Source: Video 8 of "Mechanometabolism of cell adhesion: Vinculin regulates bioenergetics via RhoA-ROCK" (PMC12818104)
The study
The authors ask how vinculin, a focal adhesion protein that links the actin cytoskeleton to sites of attachment to the extracellular matrix, relates to energy use, shape and migration in MDA-MB-231 human breast adenocarcinoma cells. They compare parental cells with a CRISPR/Cas9 vinculin-knockout line and use drugs acting on the RhoA/Rho kinase (ROCK)/myosin II pathway.

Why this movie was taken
It is one of four matched movies (parental or knockout cells, each with the ROCK inhibitor Y-27632 or its vehicle). This one shows vinculin-knockout cells on a 2D surface after 20 h in vehicle only (deionized water), so no inhibitor is present. Single panel, phase contrast, 10x objective, no fluorescent marker; grey levels are optical contrast only. Frames are about 4 s apart; the printed clock runs from 0 to 298 s. Cells were kept at 37°C and 5% CO2. Scale bar 100 µm (white bar, lower right).

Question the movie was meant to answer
How do the outlines and protrusions of cells lacking vinculin behave over about 5 min without ROCK inhibition, as a comparison for the other three conditions?

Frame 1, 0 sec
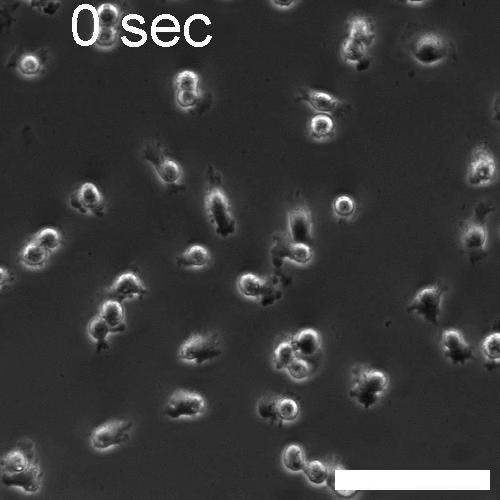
These MDA-MB-231 breast cancer cells hold on to the surface through integrins, which talin and vinculin couple to actin. Vinculin normally binds talin as it stretches under load and recruits more actin, so adhesions strengthen as myosin II pulls. Here vinculin is deleted, but the RhoA/ROCK/myosin II pathway is not inhibited, so the cortex can still contract against adhesions that are probably less well reinforced. The movie asks how the cell edge behaves in that state, over minutes, the timescale on which protrusions extend and retract.

At the start most cells are compact, with rounded bodies roughly 15 µm across whose bright phase halos indicate thick, poorly spread cells. Many are polarized nonetheless, carrying dark, lobed or ragged protrusions on one side of the body, while a minority are elongated or flatter and a few are nearly smooth spheres. After 20 h in vehicle, this rounding is unlikely to be just slow attachment, though some spheres could be mitotic or dying, and touching pairs could be recent daughters or simply neighbours. The lobes could be pressure-driven blebs or actin-driven ruffles; one still frame cannot separate them, and only the matched parental movie can tie this shape to vinculin loss.

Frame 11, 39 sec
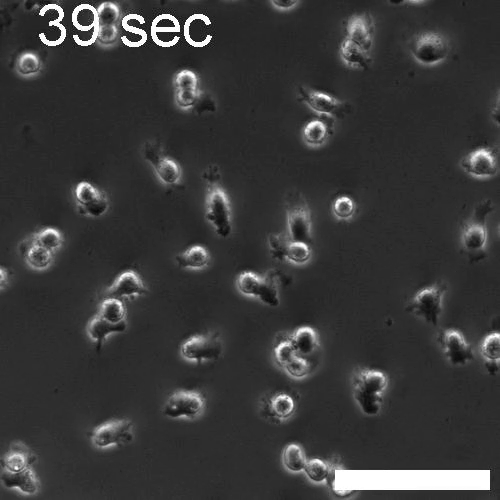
Many vinculin-knockout cells rebuild their edges within tens of seconds, so their cortex and protrusions are active while the cells stay roughly in place. The cell near the right margin draws its irregular body into a compact dome and pushes out a pointed protrusion on one side. In another cell on the left, separate lobes give way to one broad lobe, and a rounded cell lower in the field loses its dense side patch as a ragged fringe appears around it.

The round cell below the spindle-shaped one shifts about 5 µm, with a lobe emerging on the side it moves away from. That is fast for crawling in this line, so the body is probably being swung or pulled by contractile cortex over a small or weak attachment. The speed fits blebs with actomyosin retraction, but rapid ruffling would also fit. The smooth sphere, triangular cell and several spread cells hardly change, so activity differs between cells.

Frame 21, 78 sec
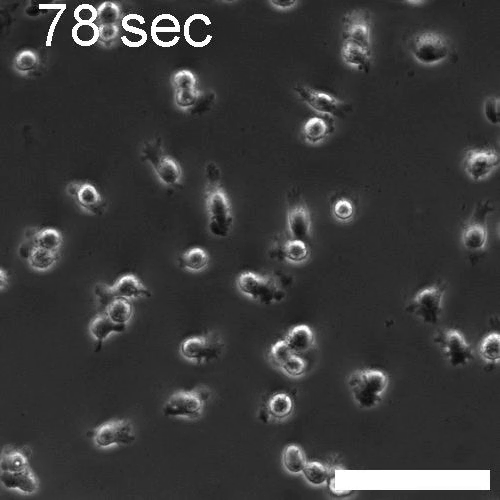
The vinculin-knockout cells keep cycling between pulling in and pushing out, and some change the side they push from. The left-hand cell keeps its broad lobe until about 63 s, then withdraws most of it by 78 s as a small, round, pale lobe forms on the opposite side. The cell near the right margin balloons its pointed protrusion into a broad, smooth lateral bulge at 43–55 s, draws it in by about 63 s and then becomes ragged again.

The smooth bulge that is gone within about 20 s is bleb-like. In spontaneously blebbing MDA-MB-231 cells, new blebs typically expand within 30 s and retract within about 2 min (PMC9016622). Quick reversals here would fit actomyosin pulling back poorly anchored protrusions; weaker anchorage without vinculin is plausible, untested here.

Not every protrusion is short-lived: the domed cell above the tailed one opens a thin, ragged veil about 6 µm wide on one flank at about 51 s and keeps it, while its narrow opposite process hardly changes. This looks more like actin-driven spreading than a single bleb. The small rounded cell between them shifts about 4 µm, perhaps pushed or pulled by its neighbours. The smooth sphere drifts about 2 µm with its outline unchanged, and the flat cell stays quiet.

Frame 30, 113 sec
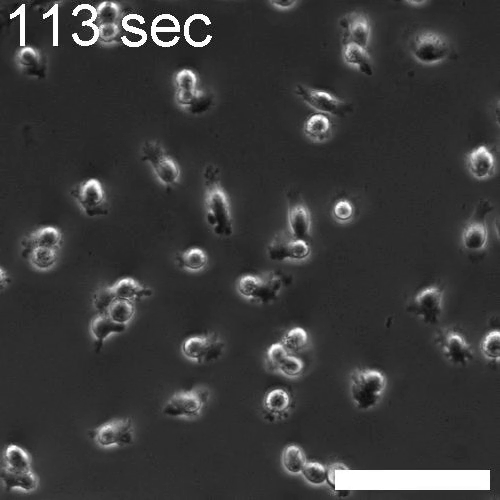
The vinculin-knockout cells keep remodelling, and one now shows a distinct bleb-like event: the cell near the right margin, ragged at 78 s, pushes out a single round knob by 90 s, keeps it for about 20 s and has almost absorbed it by 113 s. A knob that appears within two frames and then sinks slowly into the body fits fast, pressure-driven expansion followed by slower cortical retraction, though neither pressure nor cortex is measured here.

Protrusion sites keep moving. The left-hand cell draws in its small upper lobe and puts out another underneath, while the small rounded cell touching the elongated one above it builds a faint side fringe into a dense, broad lobe. A quiet rounded cell near the top left begins to push out a lobe at about 78 s and enlarges it steadily, so quiet cells can become active. The uppermost of three clustered cells starts to draw in and round up after about 102 s.

The elongated cell produces a smooth, round bulge on its flank at 106–113 s, another clear bleb-like shape; ragged fringes elsewhere look more like ruffles, so both processes probably operate. The domed cell keeps its narrow side protrusion and its flank veil, the smooth sphere keeps its outline, and the flat cell stays quiet.

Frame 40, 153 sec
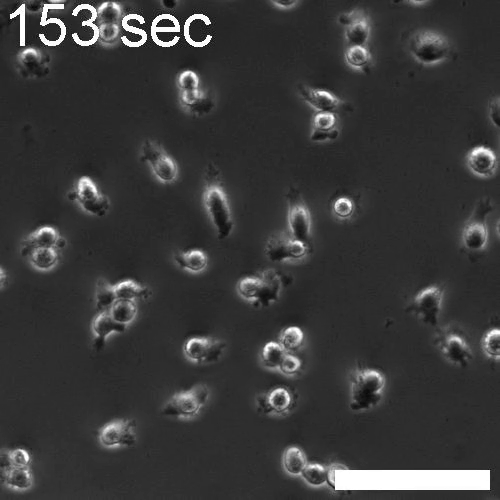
The vinculin-knockout cells keep trading body volume for lobes, most clearly in the round cell below the spindle-shaped one. Nearly round at 133 s, it opens a lower-side lobe by 145 s and a broad one by 153 s, while its bright body shrinks and moves roughly 6 µm the opposite way, toward its neighbour. Contractile cortex probably drives cytoplasm through a weak spot, bleb-style, though fast actin-driven spreading remains possible.

The elongated cell loses its round flank bulge within about 8 s, forms others on the opposite flank and along its rear, and is smoother and tapered by 153 s. Such rapid turnover fits contractile cortex recapturing blebs.

Retraction also rounds up whole cells. The lower cell of the upper-right pair withdraws its pointed protrusion by about 133 s. The three clustered cells pull in and loosen by about 125 s, opening a gap between the uppermost and the lower one, probably because contraction exceeds what their contacts resist. The cell near the right margin absorbs its last bump by about 118 s and is smooth and round until 153 s.

The domed cell still holds its side protrusion, and the flat cell stays quiet, so edge stability differs between cells of the same genotype.

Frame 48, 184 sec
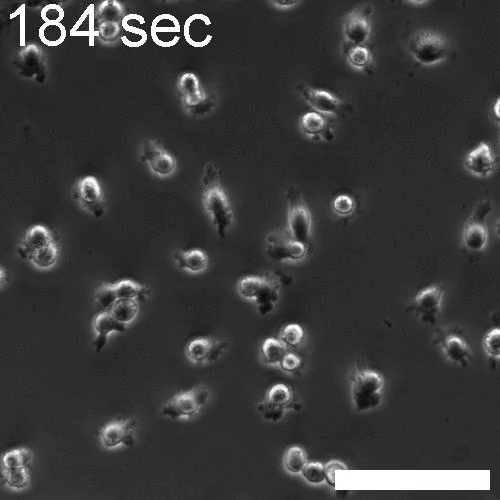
The vinculin-knockout cells again relocate lobes and swing their bodies in bursts. The round cell below the spindle-shaped one holds its broad lower lobe until 157 s. By 165 s its body has moved about 6 µm sideways and the lobe lies on the flank it moved away from, later breaking into small knobs. Such a jump followed by near rest suggests that contractile cortex, or a released attachment, pivots the body on a small or weak adhesion; steady crawling would not stop so abruptly.

The cell near the right margin reopens into a ragged, then peaked shape after roughly 35–40 s compact, so its contractions recur irregularly. The rounded cell with the fringe, lower in the field, gathers lobes on its lower side by 180 s as its body shifts about 3 µm the other way, as in the earlier bleb-like case.

Retraction continues too: a left-hand cell draws in side lobes, leaving a small tail, and the cell with a long process shortens that process while its body moves toward it, as if the process still holds the surface. The smooth sphere keeps its outline but shows a few fine projections, and the flat cell puts out a first small knob at its edge.

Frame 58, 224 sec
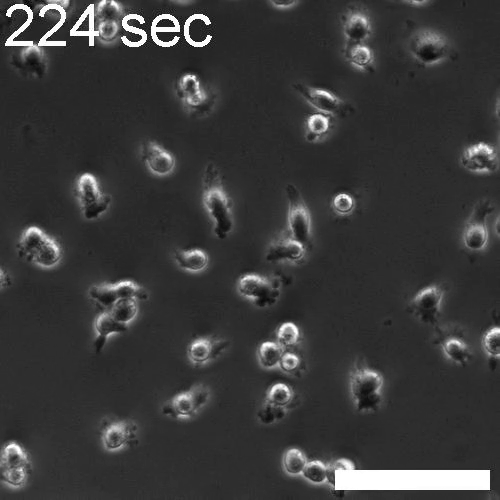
The vinculin-knockout cells go on reabsorbing lobes and opening new ones, and the round cell below the spindle-shaped one now completes a full return. Its scattered knobs give way to one dense lobe by 192 s, which is gone by 212 s, leaving a compact, nearly smooth body. By 224 s a small lobe reopens on its lower side, away from the earlier site. Withdrawal followed by bulging elsewhere fits myosin-driven cortex recapturing one bleb while pressure finds another weak spot, though myosin is not measured here.

The cell near the right margin draws in its peak by about 192 s, then broadens and becomes studded with small round knobs from 204 s. Many simultaneous knobs look more like blebbing than a single ruffle.

The left-hand cell rebuilds its small tail into a broad lobe. The spindle-shaped cell sharpens one tip, extending it by only about 2 µm, and the domed cell flattens as its flank veil condenses into a dense lobe; both are slower changes that look more like actin-driven extension. The smooth sphere stays round. The flat cell keeps a small, ragged knob at its edge, so even this stable cell has begun to protrude.

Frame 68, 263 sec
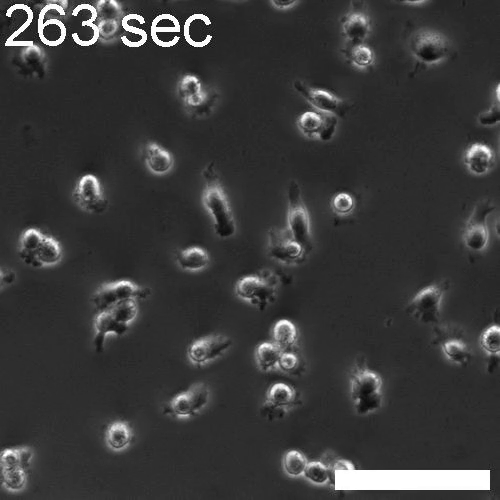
The vinculin-knockout cells keep swapping compact and lobed states, and the round cell below the spindle-shaped one repeats its cycle faster. Its lower lobe broadens by about 231 s and is gone by 255 s. Between 251 and 263 s its body swings about 5 µm sideways as a large dense lobe opens on the side it leaves. This repeated slow withdrawal and sudden pivot fits contractile cortex acting on a weak attachment, though a local attachment release could also start it.

The cell near the right margin draws in most of its knobs by about 243 s, but at the same time opens one round lobe on its lower side, which shrinks by 263 s. Many small knobs thus give way to one larger, bleb-like outlet. A lower-left cell withdraws its scattered knobs and becomes nearly smooth, while the left-hand cell's broad lobe breaks into a fading fringe. The elongated cell forms flank bulges at 247–255 s and loses them by 263 s, as blebs would.

By contrast, the small rounded cell under its elongated neighbour spreads its dense lobe into a thin, ragged veil, more like actin-driven ruffling. The flat cell keeps its body shape but extends a thin process by 247–263 s, reaching about 8 µm from its edge.

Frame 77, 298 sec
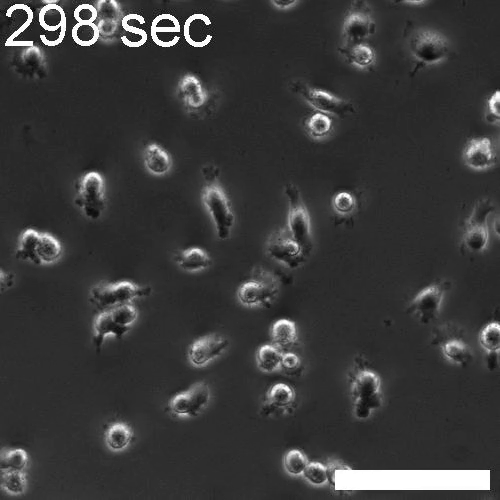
The vinculin-knockout cells end the movie still exchanging lobes for compact bodies. The round cell below the spindle-shaped one keeps its dense lobe until 267 s, breaks it into knobs by 275 s and absorbs almost all of it by 298 s. Its body slides about 7 µm back toward the shrinking lobe, mostly between 275 and 290 s, as expected if contractile cortex recaptures a bleb and cytoplasm flows back around a small attachment. It ends only about 1 µm from where it started, whereas some neighbours have moved 9–16 µm.

The cell near the right margin ends its compact phase with a peak at 271–275 s, then a broad, knobbed outline from 282 s. The left-hand cell rebuilds its faded fringe into a dense, knobbed lobe.

The smooth sphere keeps its round body, but the fringe of fine projections beneath it becomes clearer, perhaps filopodia or retraction fibres. The flat cell keeps its body shape, but its thin process thickens into a dark bridge that reaches a small speck which has not moved, perhaps debris or a substrate-bound remnant. Slow outgrowth and thickening suggest an actin-based process that has found a hold, unlike the short-lived lobes of the rounded cells. This movie alone cannot show whether that instability depends on vinculin loss or ROCK.

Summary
Integrins hold MDA-MB-231 cells to the surface, and talin and vinculin couple them to actin. Without vinculin, myosin II probably pulls on less reinforced adhesions. In these knockout cells, most bodies stay thick and rounded, and many edges rebuild within 10–40 s. Compact phases alternate with lobes, knobs or ragged fringes, often on a new side.

The round cell below the spindle-shaped one shows this best. It opens a broad lobe by 153 s, pivots by 165 s, is smooth by 212 s, pivots again by 263 s and is nearly smooth at 298 s, with only about 1 µm net displacement. The cell near the right margin switches irregularly between compact, single-knobbed and many-knobbed shapes.

Smooth, short-lived bulges fit blebbing, and thin veils fit actin-driven ruffling, so both probably operate. Some bodies travel 9–16 µm over the movie. The flat cell keeps its shape but grows a thin process, from a small knob by about 184 s to about 8 µm by 263 s.

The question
The movie shows clearly that, without ROCK inhibition, many vinculin-knockout cells have irregular, unstable outlines. Lobes appear, relocate and are withdrawn within tens of seconds, mostly on rounded bodies. The response is uneven: the smooth sphere, flat cell and triangular cell change little.

The matched movies supply the comparison. Parental cells in vehicle (Video 7) are mostly flat, spread or elongated, with steadier outlines, and knockout cells in Y-27632 (Video 10) are mostly spindles, with a few still round. About 14–18% of the cell area changes over 39 s here, against about 8–14% and 9–12% in those two. Part of that gap reflects the smaller knockout cells, since the difference per length of edge is small. Together they fit vinculin loss promoting the rounded, lobed state and ROCK activity sustaining it. Each is one field, so this is a consistent pattern, not proof.

In this movie blebs and ruffles are inferred from shape. A knockout cell imaged for actin and membrane (Video 5) carries large, round, thin-rimmed bulges, one appearing within 5–10 s, which supports blebbing.

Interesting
First, bodies repeatedly swing away from a growing lobe and back as it shrinks (145–165 and 251–298 s). This could be cytoplasm moving around a small attachment. I am fairly sure of the motion, less of the cause. Imaging F-actin, myosin II and membrane together, with interference reflection for contacts, would test it.

Second, a cell with a long process at 0 s moves its body about 11 µm toward it, mostly after about 130 s, and is a compact oval by 298 s. The process may be an anchored front that pulls the body, or one simply being reabsorbed. The shortening is clear, its meaning uncertain. Traction force microscopy with labelled paxillin could separate these.

Third, three clustered cells round up and loosen between about 102 and 125 s, the uppermost moving about 16 µm by 298 s. Weakened cell–cell contacts are possible, since vinculin is recruited to cadherin junctions elsewhere (PMC3215179), but this line is reported to lack classical cadherins (PMC2656544), and separating daughters would look similar. Confidence is low; lineage tracking, junction labelling and vinculin re-expression would help.

